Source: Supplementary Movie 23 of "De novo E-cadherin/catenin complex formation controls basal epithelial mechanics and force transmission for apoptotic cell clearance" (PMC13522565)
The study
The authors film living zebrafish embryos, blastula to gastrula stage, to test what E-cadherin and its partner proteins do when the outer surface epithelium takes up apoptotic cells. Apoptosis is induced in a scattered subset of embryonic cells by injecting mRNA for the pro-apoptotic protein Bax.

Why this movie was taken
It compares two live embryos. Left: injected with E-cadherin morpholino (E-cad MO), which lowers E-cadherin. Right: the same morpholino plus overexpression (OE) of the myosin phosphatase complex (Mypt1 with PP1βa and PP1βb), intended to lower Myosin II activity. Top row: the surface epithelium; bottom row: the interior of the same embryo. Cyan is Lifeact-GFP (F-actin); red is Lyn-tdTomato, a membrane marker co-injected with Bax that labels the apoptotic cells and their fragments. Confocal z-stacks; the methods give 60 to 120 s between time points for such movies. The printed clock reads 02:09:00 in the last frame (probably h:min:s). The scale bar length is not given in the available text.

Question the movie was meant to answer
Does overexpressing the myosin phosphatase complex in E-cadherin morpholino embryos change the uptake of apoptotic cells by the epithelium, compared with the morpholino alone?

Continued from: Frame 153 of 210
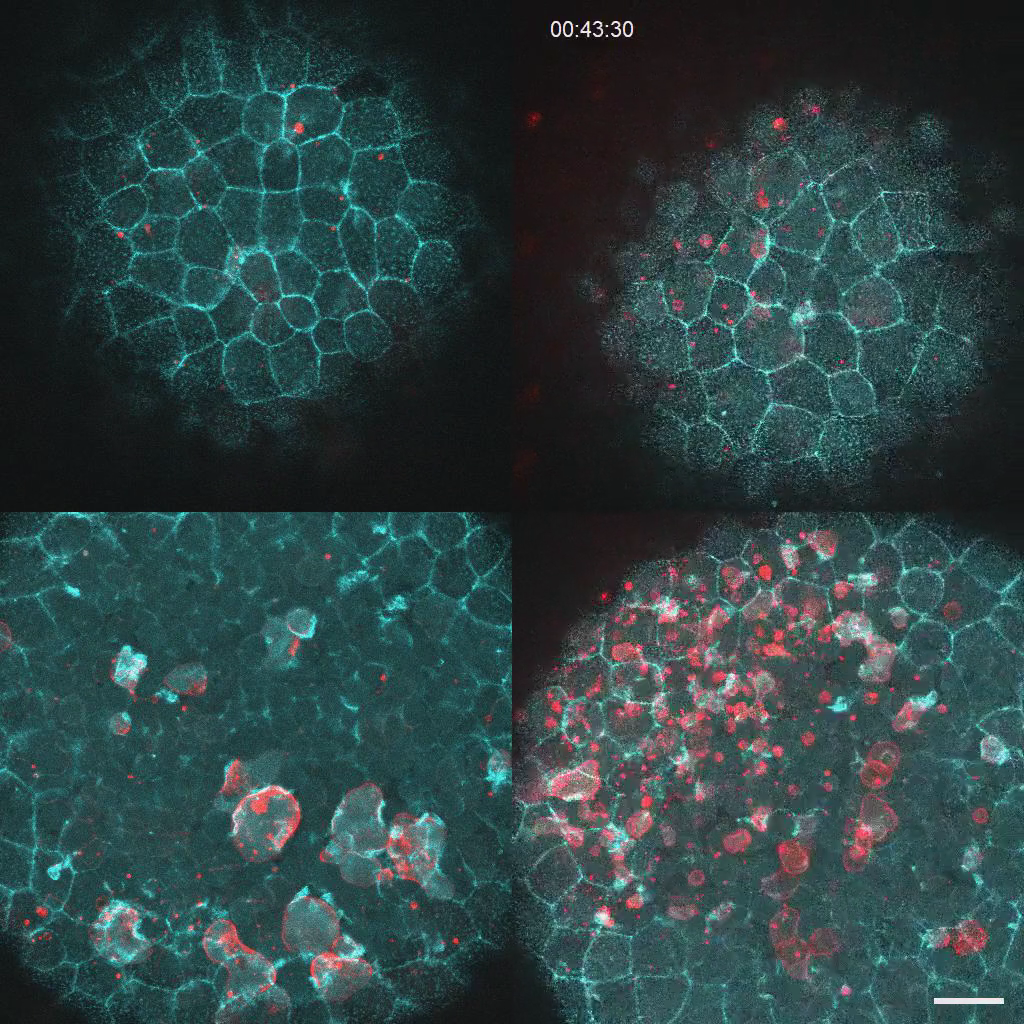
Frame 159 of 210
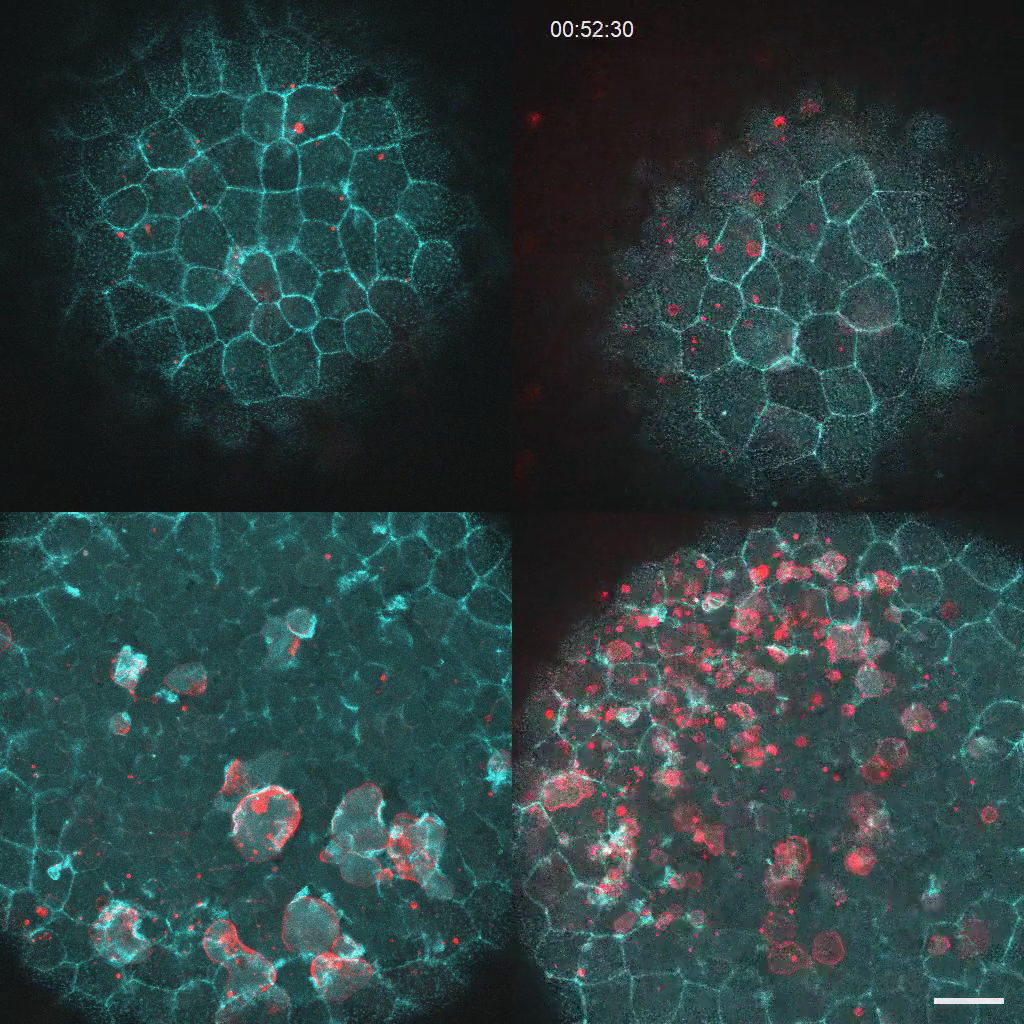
In the phosphatase embryo, the epithelium holds its cargo rather than visibly adding to it. On the debris-dense side, several Lyn-tdTomato bodies stay within cell outlines, and the larger irregular one is now smaller and rounder. Rounding could reflect compaction inside a phagosome or a change in focus. The central Lifeact patch lasts several minutes, then narrows by 52:30 into a thickened stretch of junction with no clear cargo. That favours local junctional actin remodelling over a phagocytic cup, and the sheet stays continuous.

The interior still makes new targets. One large Lyn-positive cell is broad until about 46:30, then gives way to fainter, Lifeact-rich pieces beside a compact body, probably by fragmenting. Its neighbour becomes a lobed cluster, while the paired cells stay together. The one remaining member of the Lyn-rich group stays whole as a single polygon whose Lifeact-lined edge is continuous with neighbouring epithelial junctions, so it may be a Lyn-labelled epithelial cell rather than a dying deep cell. Debris is plentiful elsewhere, and it still outpaces any resolvable uptake here.

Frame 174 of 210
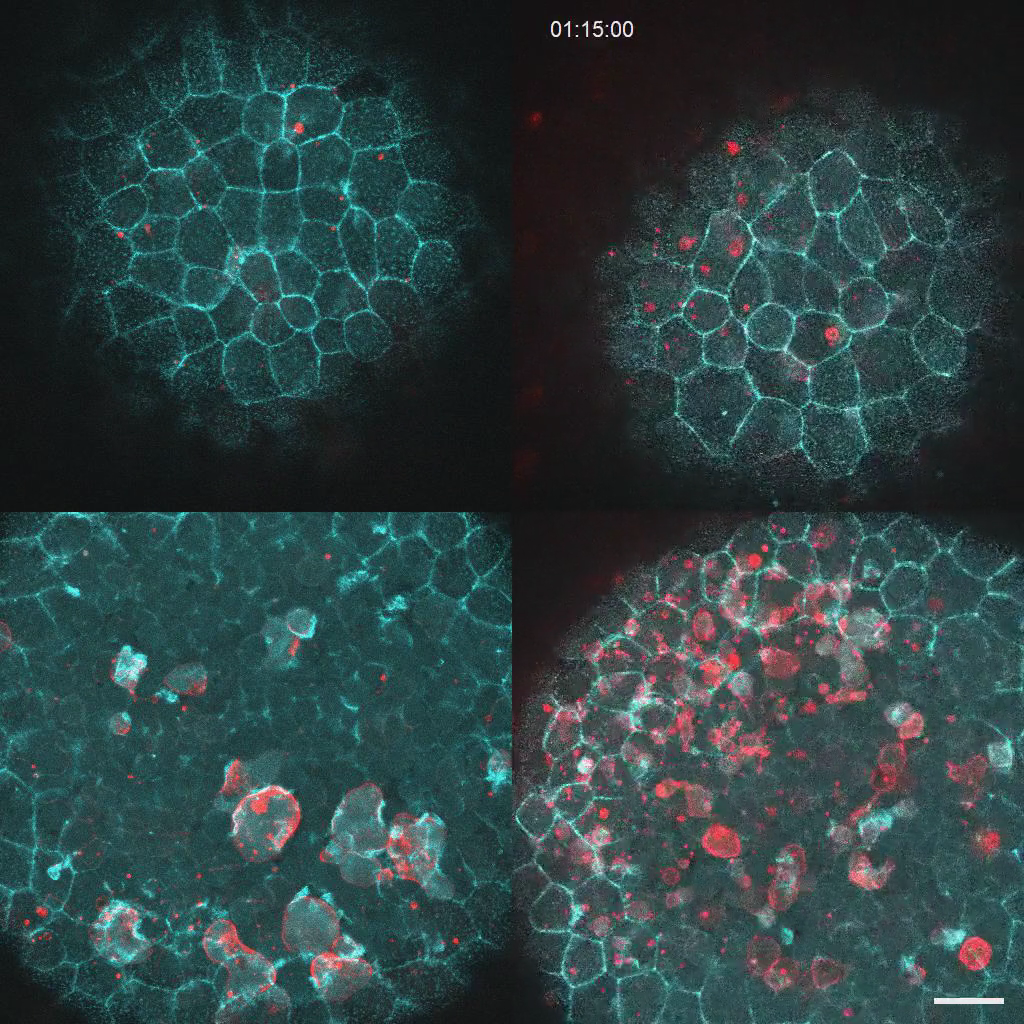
In the phosphatase embryo, the epithelium gives its best candidate so far for uptake of a large fragment. A Lyn-tdTomato body absent from a central cell at 57:00 appears there faintly by 58:30 and brightens over the next minutes. At 1:03:00 a complete ring of Lifeact outlines it, close to the cell border, and by 1:04:30 the ring is gone, leaving a round body that keeps its size inside the cell outline through 1:15:00. Lifeact flares at the neighbouring junctions until about 1:07:30. A brief actin shell followed by retained cargo fits a phagocytic cup that closes and sheds its actin. The body could also have risen from beneath the sheet with its own actin cortex, and membrane sealing is not reported. Several older bodies persist on the debris-dense side, and the total in view does not rise.

In the interior, more polygonal Lifeact outlines enclose small bodies near the margin, consistent with either accumulating cargo or a shifted focal plane. The polygonal Lyn-positive cell shrinks in this plane and is gone by about 1:07:30. Deeper clone cells keep reshaping, one drawing out into a ragged strand, while other intact, rounded cells come into view. The low-E-cadherin sheet therefore seems able to ingest cargo, but the unequal debris supply still prevents crediting the phosphatase.

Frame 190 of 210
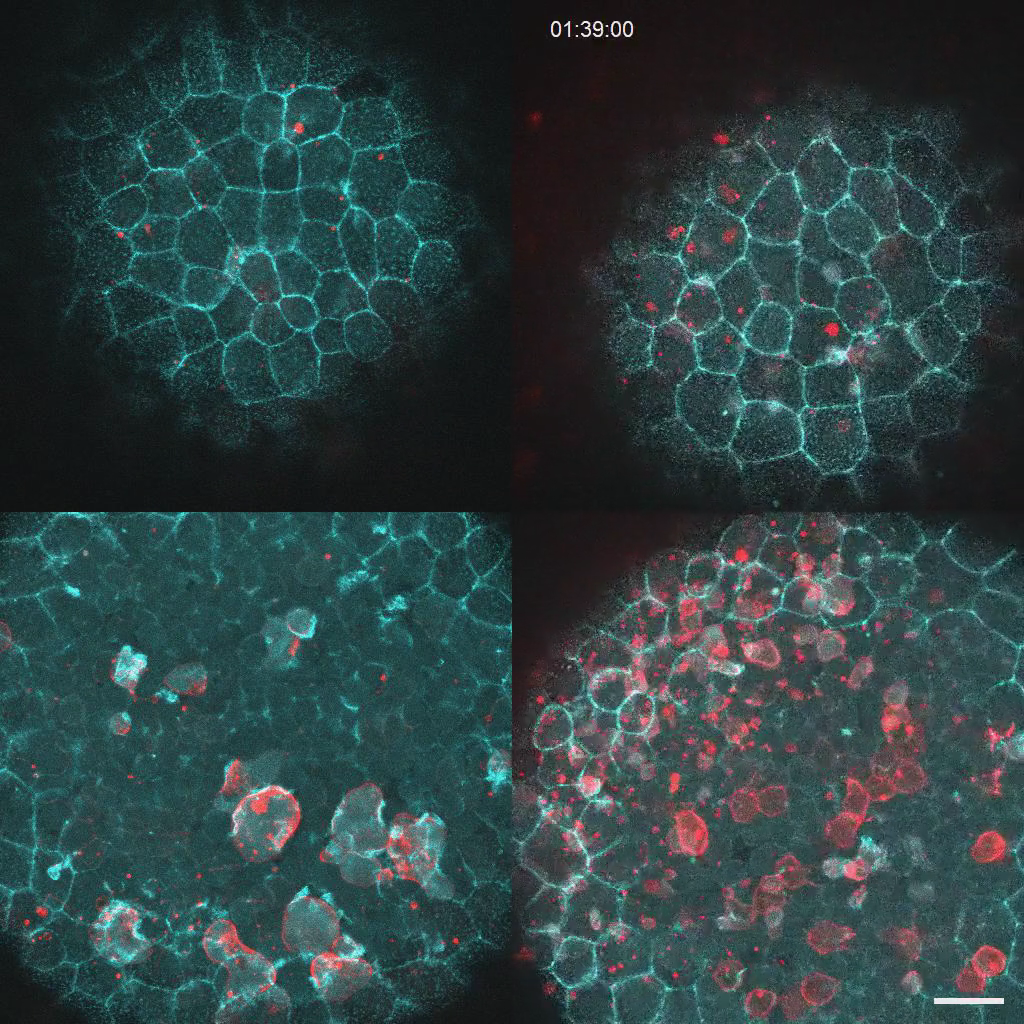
In the phosphatase embryo, the epithelium gains a second candidate cargo while holding the first. In another cell near the centre, Lifeact gathers just inside the border at 1:22:30 and condenses to a bright cap on a faint Lyn-tdTomato body at 1:24:00. By 1:25:30 the cap is gone and a round body remains, still there at 1:39:00, repeating the sequence of transient actin then retained cargo. Lifeact also flares at junctions around the first candidate near 1:39:00, with Lyn-tdTomato nearby but nothing enclosed. That first cargo has stayed in its cell for about 40 minutes, and its outline has shrunk by about a fifth while brightening, which fits phagosome compaction, though focus could contribute.

Below the debris-dense side, ragged Lyn-tdTomato clumps have largely given way to scattered small bodies by 1:39:00, and many polygonal Lifeact outlines at the margin enclose such bodies. From about 1:27:00, two rounded, thickly outlined cells there also contain specks; they could be cargo-bearing epithelial cells, perhaps rounding for division, or cells newly in focus.

Not every clone cell is breaking up. One large Lyn-positive cell extends a lobe by 1:22:30, then becomes compact again, while others remain whole and gather in a chain. The target supply is still being renewed.

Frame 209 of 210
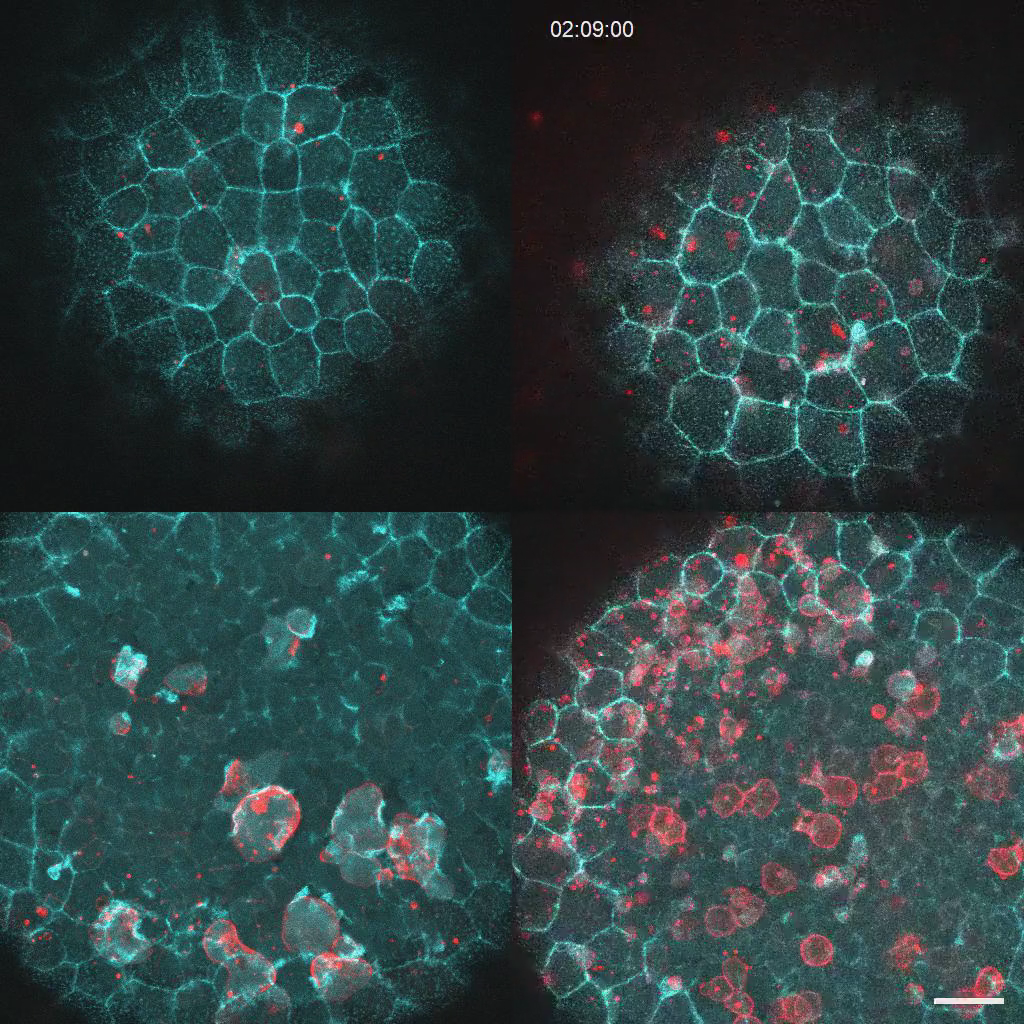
The phosphatase epithelium ends with a run of actin-coated bodies becoming retained cargo, the clearest sign of uptake in this embryo. One body at a junction gains a full Lifeact ring at 1:51:00, moves into the cell interior, sheds its actin within about 3 minutes and stays as a ring-like Lyn-tdTomato body to the end. In another cell, a Lifeact-coated body at 1:48:00 is followed by an uncoated Lyn body by 1:51:00, and from about 1:55 dense Lifeact bodies come and go beside it. Each step fits cup closure and actin shedding, though arrival of actin-rich fragments from below is not excluded. The first central cargo stays compact until about 1:48:00, then becomes irregular and elongated, so steady compaction no longer fits. The adjoining junction thickens with Lifeact from about 1:58:30, with fragments beside it.

Visible bodies in the sheet roughly double after 1:39:00, to about 40 to 50, by new uptake, breakdown of earlier cargo, or both. That is far above the morpholino-only sheet's final 8 to 15, but only about back to this embryo's own starting level.

In the interior, several large Lyn-positive cells extend tapered processes, most clearly from 1:51 to 2:03, then partly shorten them, so they are probably viable and motile. The endpoint fits improved uptake at lower Myosin II activity, but the head start in cargo and debris fits it as well.

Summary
The surface epithelium acts as a non-professional phagocyte, taking up Bax-induced apoptotic fragments from the deep cells beneath it. E-cadherin can couple it to contractile actomyosin, which myosin phosphatase should relax. Both sheets stay continuous throughout, so knockdown may be partial or adhesion by EpCAM, partly redundant with E-cadherin in this layer (PMC2700972), may hold them. The embryos are played in sequence, each on its own clock.

In the morpholino-only embryo, labelled clone cells accumulate in view over the first 45 minutes. Most stay large, with shifting Lifeact-rich caps, and shed little debris. The epithelium starts with no clear Lyn-tdTomato body and reaches about 8 to 15 by 2:00. One is a good uptake candidate: a compact Lifeact coat at 1:39–1:43 gives way to a round body that persists.

The phosphatase embryo starts with abundant debris and about 35 to 50 bodies already in the epithelial plane. That number drops to roughly 20 to 30 over the first hour and returns to about 40 to 50 only after 1:39. At least four bodies pass through a brief Lifeact ring, cap or coat and then remain as cargo (about 1:03, 1:24, 1:48 and 1:51). Actin coats lasting minutes and then lost fit phagocytic cups closing, but membrane sealing is not reported.

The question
Partly. The phosphatase epithelium ends with several times more Lyn-tdTomato bodies (frame 209) than the morpholino-only sheet (held final state, frames 142–209), and shows more actin-coated uptake candidates, at least four against one. That is the direction expected if lowering Myosin II activity improves uptake when E-cadherin is low. In retinal pigment epithelium, ROCK inhibition is enough to restore cup formation and uptake when the engulfment receptor is missing (PMC8394172). However, the excess is already there in frame 1, and the final count only returns to that starting level. The interior supply is also larger (roughly 100 against 60 small bodies late on, with one detection setting), and a crude normalisation to it was not stable between settings. Morpholino-only cells do ingest. One pair, without a Myosin II readout or an E-cadherin-intact control in the same movie, cannot credit the phosphatase.

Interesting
1. Morpholino-only clone cells stay mostly whole, while many in the phosphatase embryo fragment. ROCK-driven contraction promotes apoptotic break-up in other cells (PMC11139034), so relaxation might have predicted the reverse. Different Bax dose or timing is the likeliest cause; confidence in a phosphatase effect is low. Test with matched doses, a caspase reporter and fragment counts over time.

2. Some Lyn-positive cells in the phosphatase embryo seem viable: one probably divides around 0:20–0:27, a polygonal one near the surface may itself be epithelial, and several extend and partly shorten tapered processes at 1:51–2:03. They may have sublethal Bax levels or attempt clearance themselves. Confidence is moderate for motility and low for clearance. Track them with caspase and nuclear reporters.

3. Lifeact flares come in two kinds. Compact rings, caps or coats on a Lyn body vanish within about 2 to 6 minutes and leave cargo, in both embryos, as expected of phagocytic cups. Broader flares thicken junctions with no cargo enclosed (0:37–0:52 and at the end), and in the morpholino-only sheet a Lifeact arc wraps one central cell for an hour beside diffuse Lyn signal. These could be contraction, or cups that stall. Confidence is moderate for the first kind and low for the second. Image Lifeact with a Myosin II reporter and a phagosome marker, in fast z-stacks.

